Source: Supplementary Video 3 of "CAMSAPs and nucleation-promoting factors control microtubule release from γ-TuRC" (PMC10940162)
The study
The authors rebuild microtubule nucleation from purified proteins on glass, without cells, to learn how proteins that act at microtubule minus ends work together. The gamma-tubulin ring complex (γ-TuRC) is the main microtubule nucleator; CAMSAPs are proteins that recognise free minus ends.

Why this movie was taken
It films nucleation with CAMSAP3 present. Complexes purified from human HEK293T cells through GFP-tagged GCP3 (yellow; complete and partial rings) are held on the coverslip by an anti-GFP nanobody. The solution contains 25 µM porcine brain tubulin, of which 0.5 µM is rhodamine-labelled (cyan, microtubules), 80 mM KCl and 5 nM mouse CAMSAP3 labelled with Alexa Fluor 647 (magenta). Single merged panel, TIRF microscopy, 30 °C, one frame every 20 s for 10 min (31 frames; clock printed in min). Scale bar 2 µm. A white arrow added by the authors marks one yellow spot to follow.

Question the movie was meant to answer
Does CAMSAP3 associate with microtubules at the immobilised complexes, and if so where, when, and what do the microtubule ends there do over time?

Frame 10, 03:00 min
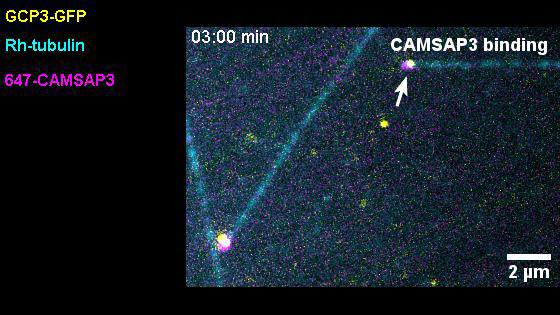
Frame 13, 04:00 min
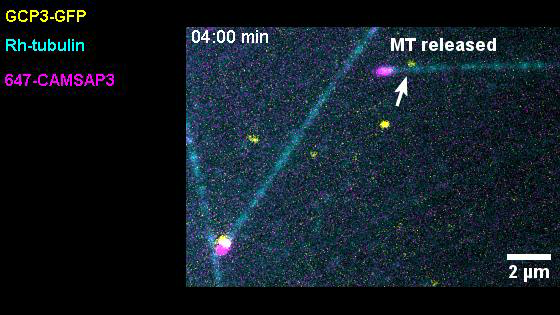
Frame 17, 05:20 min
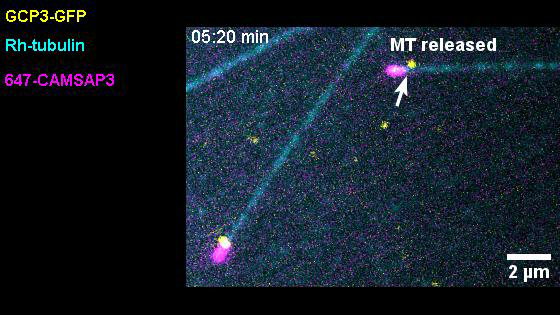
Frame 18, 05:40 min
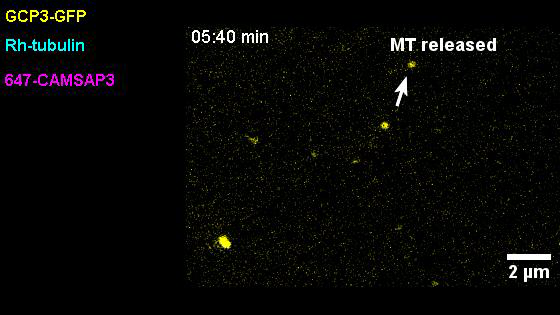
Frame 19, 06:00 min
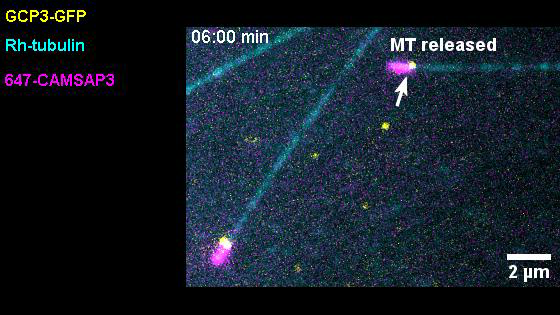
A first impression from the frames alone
Minus end seems to grow more than 1 µm past a γ-TuRC that keeps touching the lattice. Seen: CAMSAP3 starts as a compact cluster on GCP3, then lengthens to well over 1 µm on the side away from the main lattice. Its inner edge still touches GCP3, and the tubulin marks on the older lattice stay fixed relative to the GCP3 spots. Established: a γ-TuRC capping the end should block tubulin addition there. Inference: the complex no longer caps the end but may hold the polymer from its side, or one member of a cluster holds it while another has let go. A separate surface contact could give the same picture.

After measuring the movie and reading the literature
Microtubule grows backwards past its still-touching nucleation site
In four of six filmed cases measured, a microtubule grew backwards past the glass-bound complex at its base without sliding away; the paper already reports this as release with the filament stuck near the site, and what holds it there is untested.

The tests that would show what holds this microtubule (flow, GFP step counting, unsaturated channels, cryo-ET) could not be run, and the pivot fit failed. The mechanism is therefore untested.

A microtubule made on a γ-tubulin ring complex normally has a quiet, capped minus end: surface-anchored ends did not grow in an earlier reconstitution, and growth resumed only after a cap dissociated. The first reader noticed that at the older microtubule in Video 3 CAMSAP3 extends far past the complex while the complex still seems to touch the filament.

The observation holds for this microtubule. The CAMSAP3 tip sits still for about three minutes, then advances at 0.17 µm/min by about 1.25 µm, while tubulin marks on the old lattice shift by 0.05 µm or less. Tubulin-channel signal lies under the new segment and is not GFP, though clipping limits this. The arrowed microtubule in the same field shows that movement would be seen: it slides 0.9 µm and swings on release.

Over all growing ends measured, 4 of 6 stayed still: this one, Video 7, Video 6 MT1 and the CLASP2 panel of Video 10. Two slid: the arrowed one and the CAMSAP2 one in Video 8. These are the authors' chosen examples, not a frequency. Drift is well checked in Video 7, less so in Video 6, and poorly in Video 10.

What holds the filament is unknown. The inner edge of CAMSAP3 staying at the complex adds little, since CAMSAP3 that does not slide on an unmoving lattice must stay there. The base spot is at least 3.3 times brighter than its references, so a second gripping complex is possible. Two results count against a special grip: the pattern also occurs at a dim spot, and in Video 6 the first microtubule stays put while a second appears at the same spot. Contact with the glass explains all cases as well. This microtubule also predates the film, so its nucleation here is assumed.

The source paper covers the main point. It says that in some cases the microtubule remained attached to the glass near its complex, citing this video. Fig. 3e includes this microtubule, Fig. 3m plots a stationary-lattice kymograph and Fig. 5d shows the CLASP2 case. Its model goes from partial attachment to detachment. I found no report of a complex that holds after uncapping in three other papers opened or six searches. That reading stays open at about 22%; what is new is mainly numbers, so interest is low.

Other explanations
1. Contact with the glass near the complex. For: stated by the authors for Fig. 3e/Video 3. The stationary pattern occurs at 4 of 6 growing ends with different preparations, which suggests something general and not a special cluster. In Video 6, MT1 stays still (shift 0.05 µm or less, r 0.48-0.88) and is still there when a second microtubule appears at the same spot (Extended Data Fig. 3f): if this is one complex, its template was no longer used by MT1. Against: sideways motion is smallest near the spot, though the pivot is not localised. About 50%.
2. GCP3 cluster, one complex letting go and another holding. For: base spot at least 3.3x brighter; it would also allow the Video 6 re-nucleation. Against: the pattern also occurs at a dim GCP6 spot; the paper finds similar GFP brightness for attached and dissociated cases (Fig. 3k). About 20%.
3. One complex gripping the lattice side or some protofilaments. For: part attachment is in the paper's model. Against: Video 6 as above; no published side hold found. About 10%.
4. CAMSAP3 aggregate without polymer. Against: directed tip and tubulin-channel signal, though clipped. About 4%.
5. Whole microtubule sliding outward. Rejected by speckles. Below 2%.
6. The older microtubule was not nucleated at this spot; it predates frame 1. Not excluded; about 10%, overlapping with the others.

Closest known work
Nearest: PMC10940162 (opened; source): growth past the complex with a stationary lattice, put down to the glass and called release. Left as new: only numbers on one extra microtubule and the same-field contrast.
PMC9930161 (opened): γ-TuRC binding suppresses minus-end growth, which resumes after it dissociates; capping by complexes from solution, no CAMSAP.
PMC7280788 (opened): surface-anchored γTuRC ends do not grow and do not detach in 20 min; the baseline.
PMC10450741 (opened): KIF2A and spastin uncap γTuRC-nucleated microtubules, which then treadmill; no CAMSAP growth.
PMC11099078 (abstract only, not opened): partly closed γ-TuRC locally misaligned with its microtubule.

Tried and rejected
Stage drift, Video 3: removed with a separate spot; spot-to-spot distance sd 12-41 nm.
Whole-filament sliding: rejected, with an artificial shift and the arrowed microtubule as positive controls.
GFP bleed as the tubulin signal: rejected by frame 18.
Pivot fit: failed. Counting complexes: not possible, saturated.
Automatic drift estimate for the other movies: returned zero everywhere and was discarded as a failed method; spot tracking replaced it for first against last third. It works for Video 7 (7 spots) and Video 6 (median of 12). In Video 10 only about half of 8 spots agree, so its drift is poorly known.
In Video 6, drift and speckle match are weaker (r 0.48-0.88); in Video 8, captions overlie the kymograph and r is low.
Departure of the second microtubule as trigger: its signal near the base ends after frame 13, after tip growth began.

